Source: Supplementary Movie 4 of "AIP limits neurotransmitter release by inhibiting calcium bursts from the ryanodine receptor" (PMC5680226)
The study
The authors work with the nematode C. elegans and ask what AIPR-1, the worm counterpart of the human protein AIP, does in neurotransmitter release at the neuromuscular junction, and whether it works through the ryanodine receptor RYR-1 (a calcium-release channel of the ER) or the voltage-gated calcium channel UNC-2. They use recordings, calcium imaging, electron microscopy and behaviour.

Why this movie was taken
It is one of six thrashing movies comparing wild type, single mutants and double mutants. It shows one young adult hermaphrodite carrying both aipr-1(zw86), a splice-site mutation, and ryr-1(e540), a putative null, in about 60 µl of M9 buffer on an unseeded agar plate, after 1 min of recovery. Greyscale stereomicroscope view, single panel, no fluorescent marker. A motorised stage keeps the worm near the centre, so background shifts can be stage movement. The assay was recorded at 15 frames per second for 1 min; this file has 150 frames, and its exact time span is not stated. No scale bar. One thrash is one head bend to one side of the body axis.

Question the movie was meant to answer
How does a worm with both mutations move in liquid, and how often does it thrash?

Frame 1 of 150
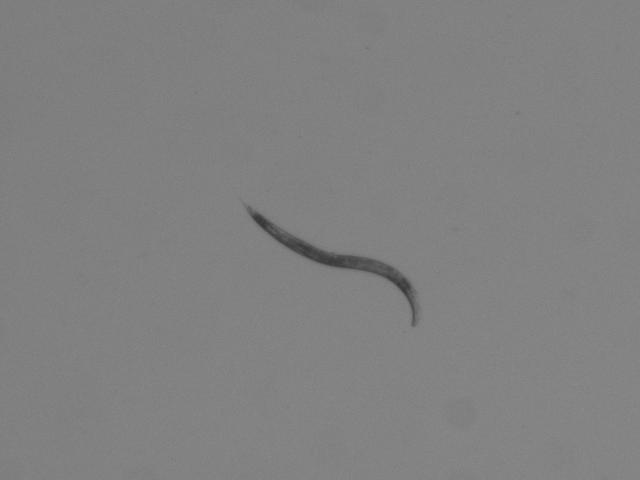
The body-wall muscles of this young adult hermaphrodite lie in dorsal and ventral bands, and swimming depends on one side shortening while the other relaxes. In *C. elegans*, cholinergic motor neurons excite the contracting side while GABAergic neurons inhibit the opposite one. UNC-2 lets calcium into motor terminals to trigger vesicle release, and RYR-1 can add calcium from the ER. RYR-1 also releases calcium inside muscle, where its loss is known to weaken movement. If AIPR-1 acts through RYR-1, removing both should resemble removing RYR-1 alone. Thrashing tests this only at the level of the whole motor system, since a slow swimmer could have faulty synapses, weak muscle or both.

At this moment the double mutant holds a shallow S: the anterior body curves strongly to one side and the midbody bends gently the other way, while the rear is nearly straight. The blunt, hooked end is probably the head, because the opposite end narrows to the fine whip typical of a hermaphrodite tail. The worm is therefore neither limp nor rigidly coiled, and its muscles can probably sustain opposing bends. One posture cannot show whether it is thrashing, or how fast; that depends on whether the head bend reverses.

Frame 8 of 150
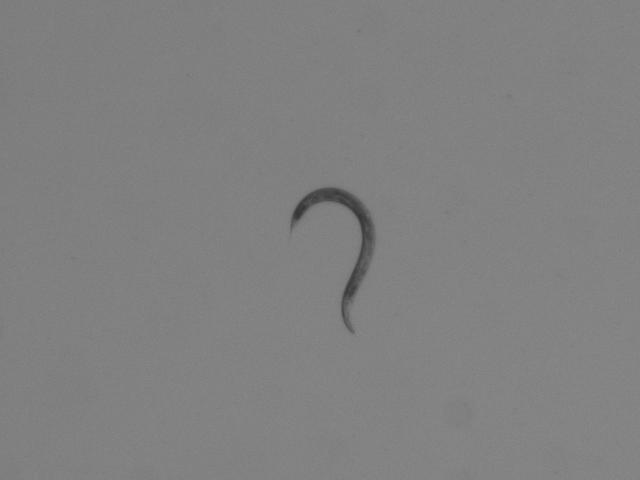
The double mutant swims by sending a bend from head to tail, so its motor circuit still drives alternating contraction along the body. The anterior bend deepens and moves into the midbody, erasing the earlier opposite bend there, then folds the worm into a C before settling in the posterior half. Meanwhile the head straightens and hooks to the other side, beginning the next thrash. The wave's origin at the blunt end supports the earlier head assignment, with forward-type swimming.

In *C. elegans*, B-type cholinergic motor neurons drive forward waves, partly by sensing the bend of the neighbouring region, while GABAergic D-type neurons relax the opposite side. Enough transmitter release and muscle calcium therefore remain for deep bends without normal AIPR-1 and RYR-1, probably because calcium entry through voltage-gated channels persists. The head reverses within seven frame steps, about half a second if the file keeps 15 frames per second, but one reversal cannot establish a thrashing rate.

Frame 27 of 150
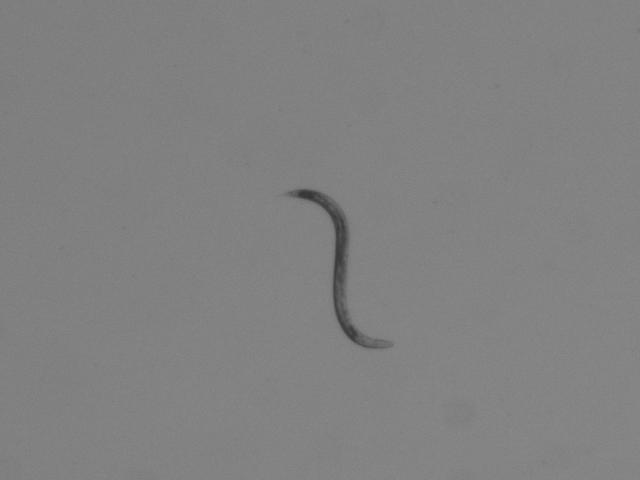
The double mutant now completes a full, repeating swim cycle, so its motor circuit sustains a rhythm rather than a single reversal. The head bends to one side, and that bend travels back and folds the midbody by frame 14. Before it has left the posterior body, the head is already turning the opposite way (frame 17). This second bend follows the same path, and by frame 27 the head has swung back, nearly restoring the posture between frames 8 and 11.

The cycle takes about 17 frames. If the file keeps 15 frames per second, that is roughly 1.1 s, or about 100 single-sided head bends per minute. Wild-type young adults in other work often swim nearer two cycles per second, so this rhythm is probably slow but coordinated. Weaker transmitter release could slow it, as could poor calcium release in muscle without RYR-1. Any additional effect of losing AIPR-1 needs the single-mutant movies.

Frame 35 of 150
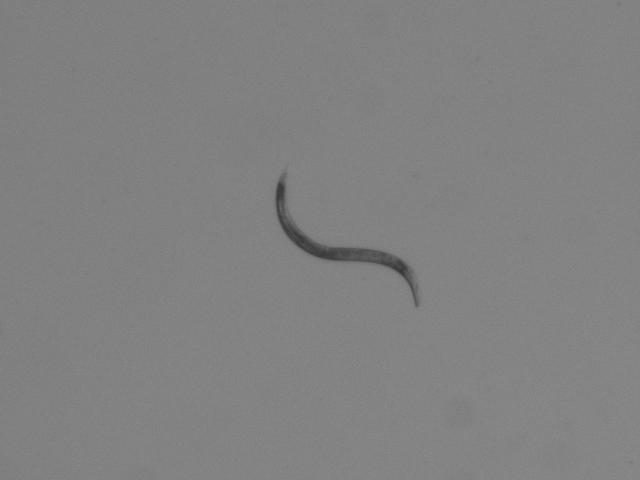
The double mutant executes another thrash, and its motor circuit begins the next bend before the current one has finished. The head bend deepens and sweeps into the midbody, replacing the opposite posterior bend and folding the worm into a tight U around frame 31. The head is already turning back at this point. By frame 35 the head is fully hooked to the other side while the old bend remains in the posterior half.

This posture nearly mirrors frame 27, so half a cycle takes about eight frames, supporting the earlier 17-frame estimate. The two sides therefore alternate with similar timing, but not equal depth: this fold turns the body through about 190°, against about 125° for the opposite bend near frame 24. The deep fold also argues against severe muscle weakness, although it does not measure force. In other work, calcium entry through the L-type channel EGL-19 generates the action potentials of worm body-wall muscle (PMC11781704); that entry probably sustains these bends here, with RYR-1 normally adding to it.

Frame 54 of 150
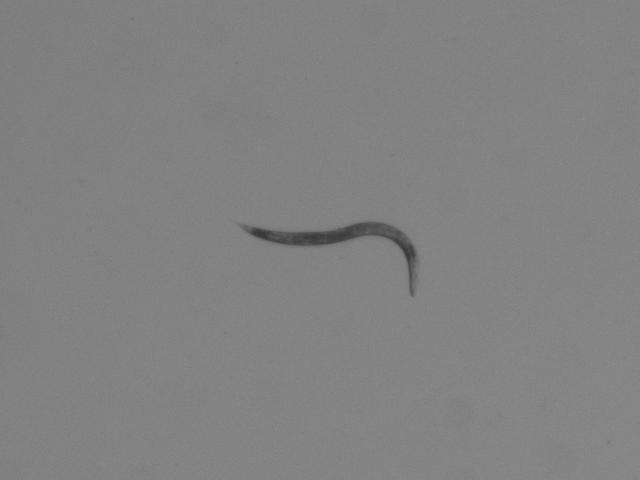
The double mutant's motor circuit completes another full cycle without a visible pause, so its rhythm holds steady over about three cycles. One bend travels from head to midbody, forming an open C by frame 41 as the head tip turns back. The opposite bend follows and closes into a tight U at frames 47–48. By frame 54 the next head bend has advanced slightly beyond its frame 35 position, giving a period of 17 to 18 frames, consistent with the earlier estimate. Transmitter supply and muscle excitation therefore show no obvious fatigue over this short stretch.

The tight fold recurs on the side that folded at frame 31 and turns the body through about 215°, while the other side reaches only about 140–150° near frame 40. Timing is thus similar on the two sides, but bend depth differs. A small bump that stays just behind mid-body, on the inner edge of the tight folds, is probably the vulva, so the deeper folds are probably ventral. Unequal ventral and dorsal motor output could produce this, but the mutations need not be the cause.

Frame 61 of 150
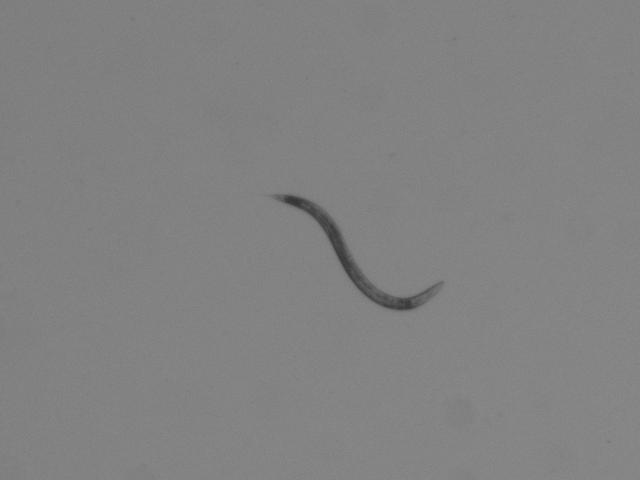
The double mutant completes another thrash, with the head switching sides before the rear has relaxed. The anterior bend travels back and folds the midbody by frame 57, then the head tip hooks the opposite way by frame 59. By frame 61 the new head bend is deep and the old one is a shallow curve near the tail. This nearly mirrors frame 54, seven frames earlier, but the large step from frame 60 to 61 is a short gap in the record, which recurs about every 15 frames, so the true half-cycle is nearer eight frames and the worm has not sped up.

The fold here turns the body through roughly half a circle on the dorsal side, which earlier looked shallower, so the dorsal muscles can also bend the body deeply.

Opening a bend needs muscle relaxation as well as opposing contraction. In other work, SERCA pumps return calcium to the muscle's ER; that clearance, with GABA inhibition, probably still works well enough here without RYR-1.

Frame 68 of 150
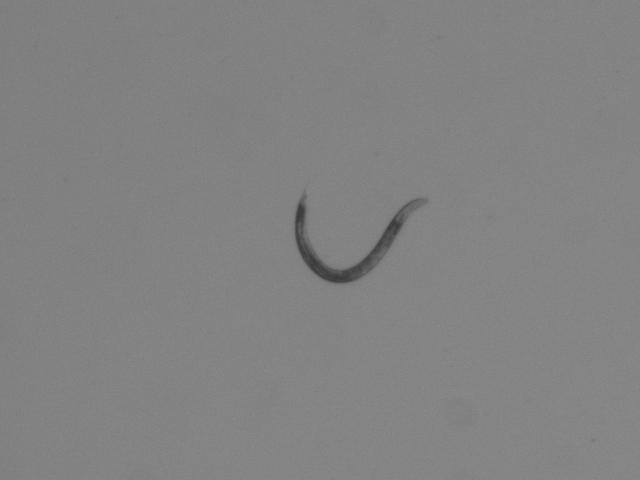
The double mutant completes another thrash, sending the anterior bend back until the midbody folds so tightly that the head nearly reaches the tail (frames 65–66). The head tip is already curving the other way, and within two frames the fold opens, leaving the old bend in the posterior half. The fold changes little between frames 65 and 66, then opens fast. Contraction of the opposite side, relaxation and elastic recoil of the cuticle could all contribute. In other work, head motor neurons such as SMD and RMD drive head bending, so probably they lead this switch.

This side also folded tightly at frames 31 and 48, so the 17–18 frame cycle persists. The new head bend is less advanced than a mirror of frame 61, giving no sign of speeding up. The turn clearly exceeds the half circle at frame 57, so my suggestion of a depth bias regains support, though its cause remains unknown.

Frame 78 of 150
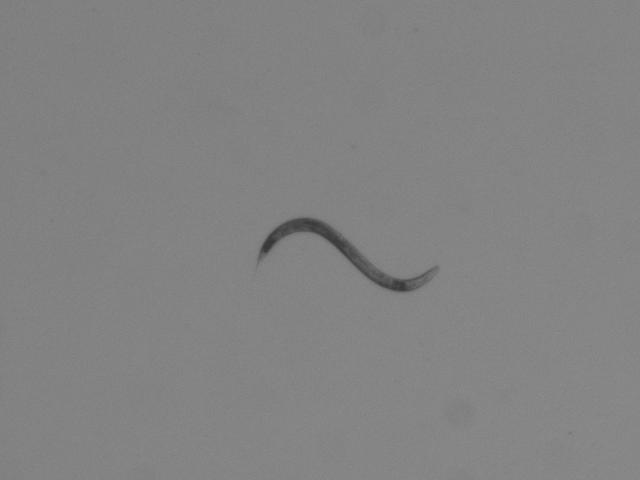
The double mutant's motor circuit completes another thrash, to the side opposite the tight fold at frames 65–66. Head muscles on the newly active side bend first (frames 70–71), while the posterior half is still opening from the previous bend. The new bend then travels back, forming an open C by frame 76. The head tip already hooks the other way, and by frame 78 the two bends share the body as an S. Frame 76 roughly mirrors frame 68, so the half-cycle is still about eight frames, with no sign of fatigue. The long pale end that leads each bend probably contains the pharynx ahead of the dark intestine, supporting the head assignment.

The bump that is probably the vulva lies on the outer edge of this bend, so the C is dorsal and the deeper folds are ventral. This C turns the body through only about 100°, although a short gap in the record between frames 75 and 76 may hide its deepest moment. Unequal ventral and dorsal motor drive could cause such a bias, but this movie cannot link it to either mutation.

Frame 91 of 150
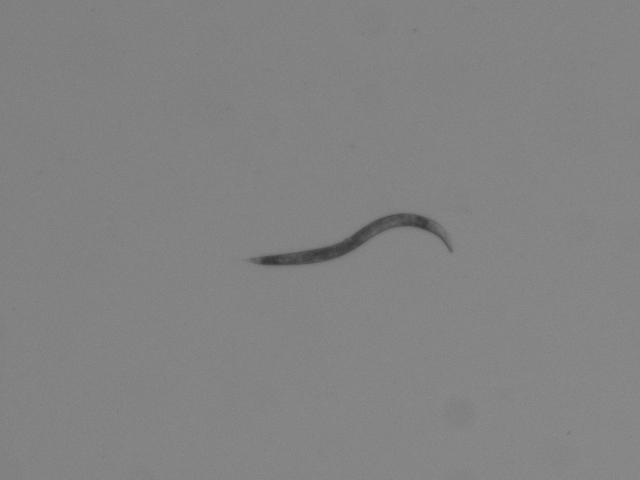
The double mutant completes another thrash toward the ventral side that folded most tightly before, but this bend lingers at midbody and fades before it reaches the tail. The anterior body curls past a half-circle turn by frame 82, and the fold then holds almost unchanged through frame 84 before the head begins to swing back at frame 85. The first opening is about as fast as after frames 65–66, yet a shallow midbody curve remains through frame 90. By frame 91 the head bends firmly to the other side while the posterior half is almost straight.

The new head bend comes roughly 20 frames after its counterpart near frames 70–72, so this cycle is longer than the earlier 17–18. The rear reaches only about 25° of ventral bend, against 54–76° after the earlier ventral folds, so propagation is weak on this stroke. In other work, B-type motor neurons sense bending ahead of them and drive the same bend behind (PMC5780042); weaker coupling or weaker drive to posterior ventral muscle could explain the loss. One cycle cannot separate normal variation from fatigue.

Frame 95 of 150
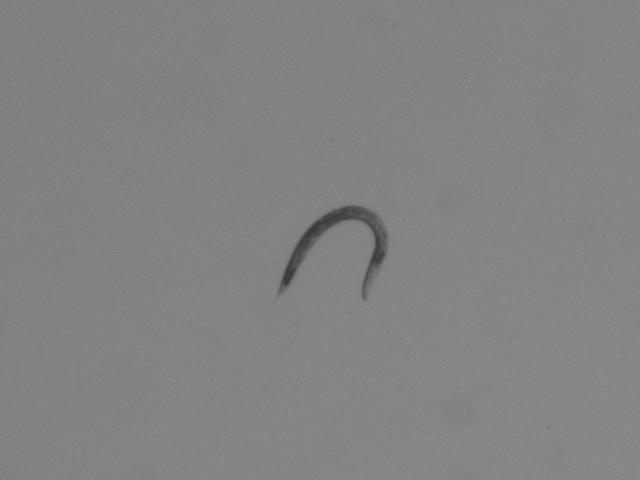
The double mutant carries the delayed stroke through as a normal head-to-tail wave, so the slower start did not mean that drive was failing on this, the dorsal, side. The anterior bend deepens and reaches the midbody by frame 94, while the posterior half loses its slight opposite curve and straightens. By frame 95 the rear is joining the new bend and the body forms an open U. Head muscles are already starting the next switch: the tip straightens at frames 93–94, then curves faintly the other way.

This posture most resembles frame 75, about 20 frames earlier, so the delayed cycle has not caught up and stays longer than 17–18 frames. Since the bend builds smoothly once begun, a late head switch is a plausible cause, though the lingering of the previous fold at midbody may also have contributed.

This side now turns through roughly half a circle, far more than on its previous stroke, so bend depth varies between strokes and the bias toward deeper ventral folds is not fixed.

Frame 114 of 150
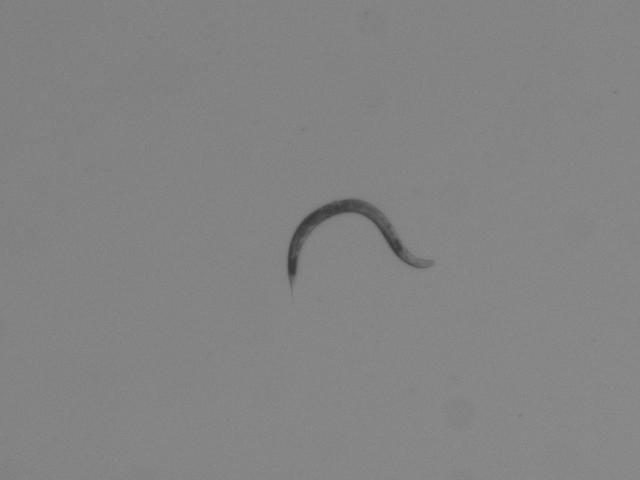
The double mutant's motor circuit returns to its usual tempo, so the preceding long cycle was not the start of a steady slowdown. The worm completes two alternating thrashes. The head hooks to the new side by frame 98, and that bend travels back into a tight U at frames 104–105. The opposite bend is deep in the anterior body by frame 111 and fills the midbody and posterior half by frame 114, with the head already hooking back. This posture most resembles frame 97, giving a period near 17 frames, or roughly 105 single-sided bends per minute if the file keeps 15 frames per second.

Propagation also recovers. After the U at frame 105 the ventral bend runs on into the rear, which reaches about 64° at frame 107 before it straightens by frame 111, whereas the previous ventral stroke faded behind the midbody. The circuit and posterior muscles can therefore still carry a full wave, so the weak stroke was intermittent. A growing shortage of releasable vesicles or muscle calcium should instead make bends progressively slower or weaker. The tight U falls on the usual deeper, ventral side, modestly supporting a depth bias.

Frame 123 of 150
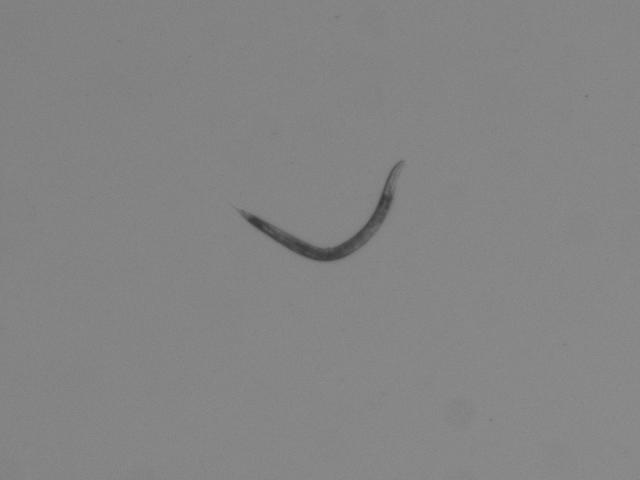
The double mutant completes another thrash toward its usually deeper ventral side, but the bend again fades behind the midbody. Head muscles deepen the new bend through frame 117 as the old one shrinks into the tail; by frame 119 the bend has folded the midbody into a U and the head tip already curves back. The fold peaks at about 175°, the shallowest ventral fold so far (earlier ones reached about 190–225°), then opens to roughly a right angle by frame 123. Opposing muscle drive and cuticle recoil probably act together here.

The rear straightens from its old dorsal bend but gains only about 10° of ventral bend, against about 64° after the fold at frame 105. Frame 123 almost repeats frame 88, in the earlier stroke whose wave also failed to reach the tail, so ventral propagation fails intermittently. Weak coupling between motor neurons or weak posterior ventral muscle drive could cause this, and the movie cannot separate them.

Ventral folds at frames 83–84, 104 and 120 are about 20 and then 16 frames apart, so timing varies. From frame 31 onward the mean is still near 18 frames, or about 100 thrashes per minute if the file keeps 15 frames per second.

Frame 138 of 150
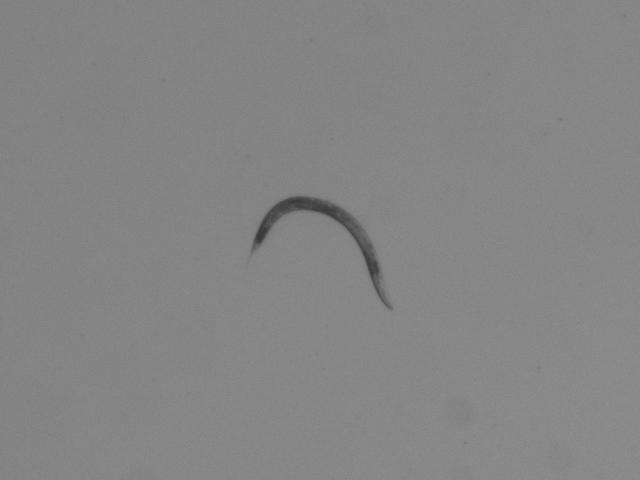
The double mutant's motor circuit now makes its slowest switch so far, yet drives the deepest bend of the record. The previous fold relaxes into a nearly straight posterior by frame 128, while the new head bend deepens only gradually from frame 125. The bend then travels back and folds the body through about 240° at frames 135–136, bringing the head to the tail tip at frame 136. This dorsal wave does reach the rear, and by frame 138 the body has reopened into an arch, with the head tip turning slightly the other way.

Opposite folds peak about 15 frames apart, nearly twice the usual half-cycle, and frame 138 comes roughly 24 frames after the similar phase at frame 114. The delay is probably in head-motor switching or early build-up, since bending and relaxation remain vigorous. It follows a ventral stroke that faded behind the midbody, as did the earlier long cycle, so incomplete propagation and late switching may be linked. Slower rhythm late in the record could be variation or early fatigue, so the tempo no longer looks steady.

This fold is dorsal, the usually shallower side, so I no longer consider a fixed depth bias well supported.

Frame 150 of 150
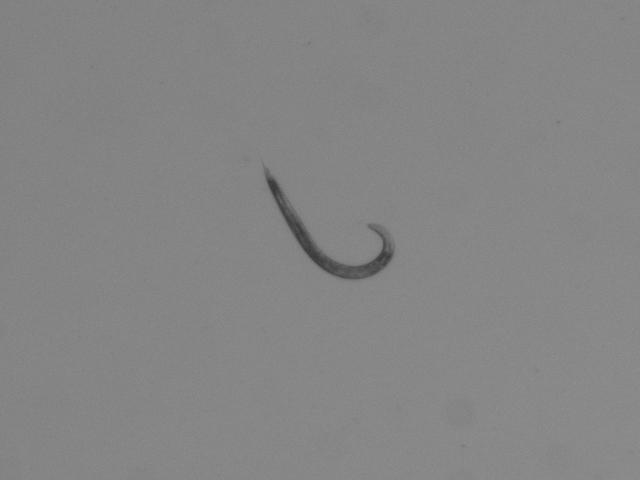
The double mutant's motor circuit briefly stalls with the head already turned, then resumes with a strong head bend. The last fold opens quickly, leaving the body almost straight by frame 142 with the head tip hooked to the new side, so relaxation and the head switch are prompt on this stroke. The posture then barely changes through frame 146, before the anterior muscles deepen the bend into a full hook by frame 150. The head does not go slack during the pause: it holds a bend of about 60–80°, while the neck behind it stays nearly straight and joins only as movement resumes. Drive to the head muscles therefore probably persists, and what lapses is the spread of the bend into neck and midbody.

The next midbody fold on this side has not formed 30 frames after frames 119–120, making this the longest cycle. That lowers the estimate from frame 31 onward to at most about 90 thrashes per minute, if the file keeps 15 frames per second. An intermittent pause fits better than muscle exhaustion, since bending is vigorous once it returns, but early synaptic fatigue remains possible. Whether losing AIPR-1 adds anything to losing RYR-1 still needs the single-mutant movies.

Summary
Swimming needs motor neurons to excite muscle on one side while GABAergic neurons relax the other. Head bends then pass tailward, in other work through B-type motor neurons sensing neighbouring bends (PMC5780042). This aipr-1; ryr-1 double mutant kept that system running. Its head led every stroke, and until the late slow strokes each new bend began before the previous one left the posterior body. A full cycle took about 17–18 frames through the first half (about 1.2 s at 15 frames per second; times below assume this). The midbody folded into a ventral U at frames 31, 47–48 and 65–66 (2.1, 3.2 and 4.4 s), with dorsal bends between. Timing then varied. One cycle lengthened to about 20 frames near frame 91 (6 s), a shorter one followed around frames 105–120 (7–8 s), and a slow dorsal fold, the deepest of the record, brought head to tail at frame 136 (9 s). The ventral bends at frames 83–84 and 120 faded behind the midbody, and each was followed by a late stroke. The worm paused nearly straight, head still bent, at frames 142–146 (9.5–9.7 s), then bent its head strongly by frame 150. Calcium entry through voltage-gated channels probably sustained release and contraction.

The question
The double mutant swims with alternating, head-to-tail bends that reach both sides (frames 8–35, 65–78, 98–114), without paralysis or lasting coiling. It makes about 15 body bends in 150 frames. Motion jumps by about one extra frame every 15 frames, as expected if frames are stored in one-second blocks, so the file probably spans about 10 s and the rate is about 90 thrashes per minute. The wild-type companion movie supports this time base: it makes about 41 bends in the same number of frames, or about 4 per second, close to the over 4 per second reported for healthy wild type (PMC2729753). The companion ryr-1 worm makes about 14 bends and the aipr-1 worm about 73. The double mutant therefore swims like ryr-1, not like the fast aipr-1 mutant. This is what one expects if AIPR-1 acts through RYR-1, but a ryr-1 worm may simply be unable to swim fast. One worm per genotype cannot give an average, and the movies cannot separate synaptic from muscle causes; loss of the receptor is known to slow thrashing, and its expression in both neurons and muscle affects locomotion (PMC7644089).

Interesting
1. The double mutant bends more slowly but more deeply than wild type: its main folds turn the body through roughly 100–240°, against mostly 50–150° in the wild-type movie. The mutations may limit rhythm or switching more than maximum bending, or slow strokes may simply have time to grow deeper. Confidence in the difference between these two worms is high, in its cause low. Curvature tracking of many worms, with neuron- or muscle-specific RYR-1 rescue, would test this.

2. Ventral waves sometimes fail to reach the tail: the rear gains only about 10–25° after the folds at frames 83–84 and 120, against 54–76° after the other five ventral folds. The late pause is similar in kind, since the head holds its bend while the neck stays straight (frames 142–146). Spread of the bend from one region to the next may lapse intermittently, or synapses may begin to tire. Confidence in the events is high, in their cause low. Longer recordings with calcium imaging of motor neurons and muscle would help, as would optogenetic stimulation during pauses.

3. Most ventral folds are deeper than the dorsal ones, judged by a small bump just behind mid-body that is probably the vulva, although dorsal bends at frames 6 and 135–136 break the pattern. This could reflect unequal ventral and dorsal drive, or chance. Confidence is moderate for the side and low for the cause. Measuring curvature on both sides in many worms, including wild type, would settle it.

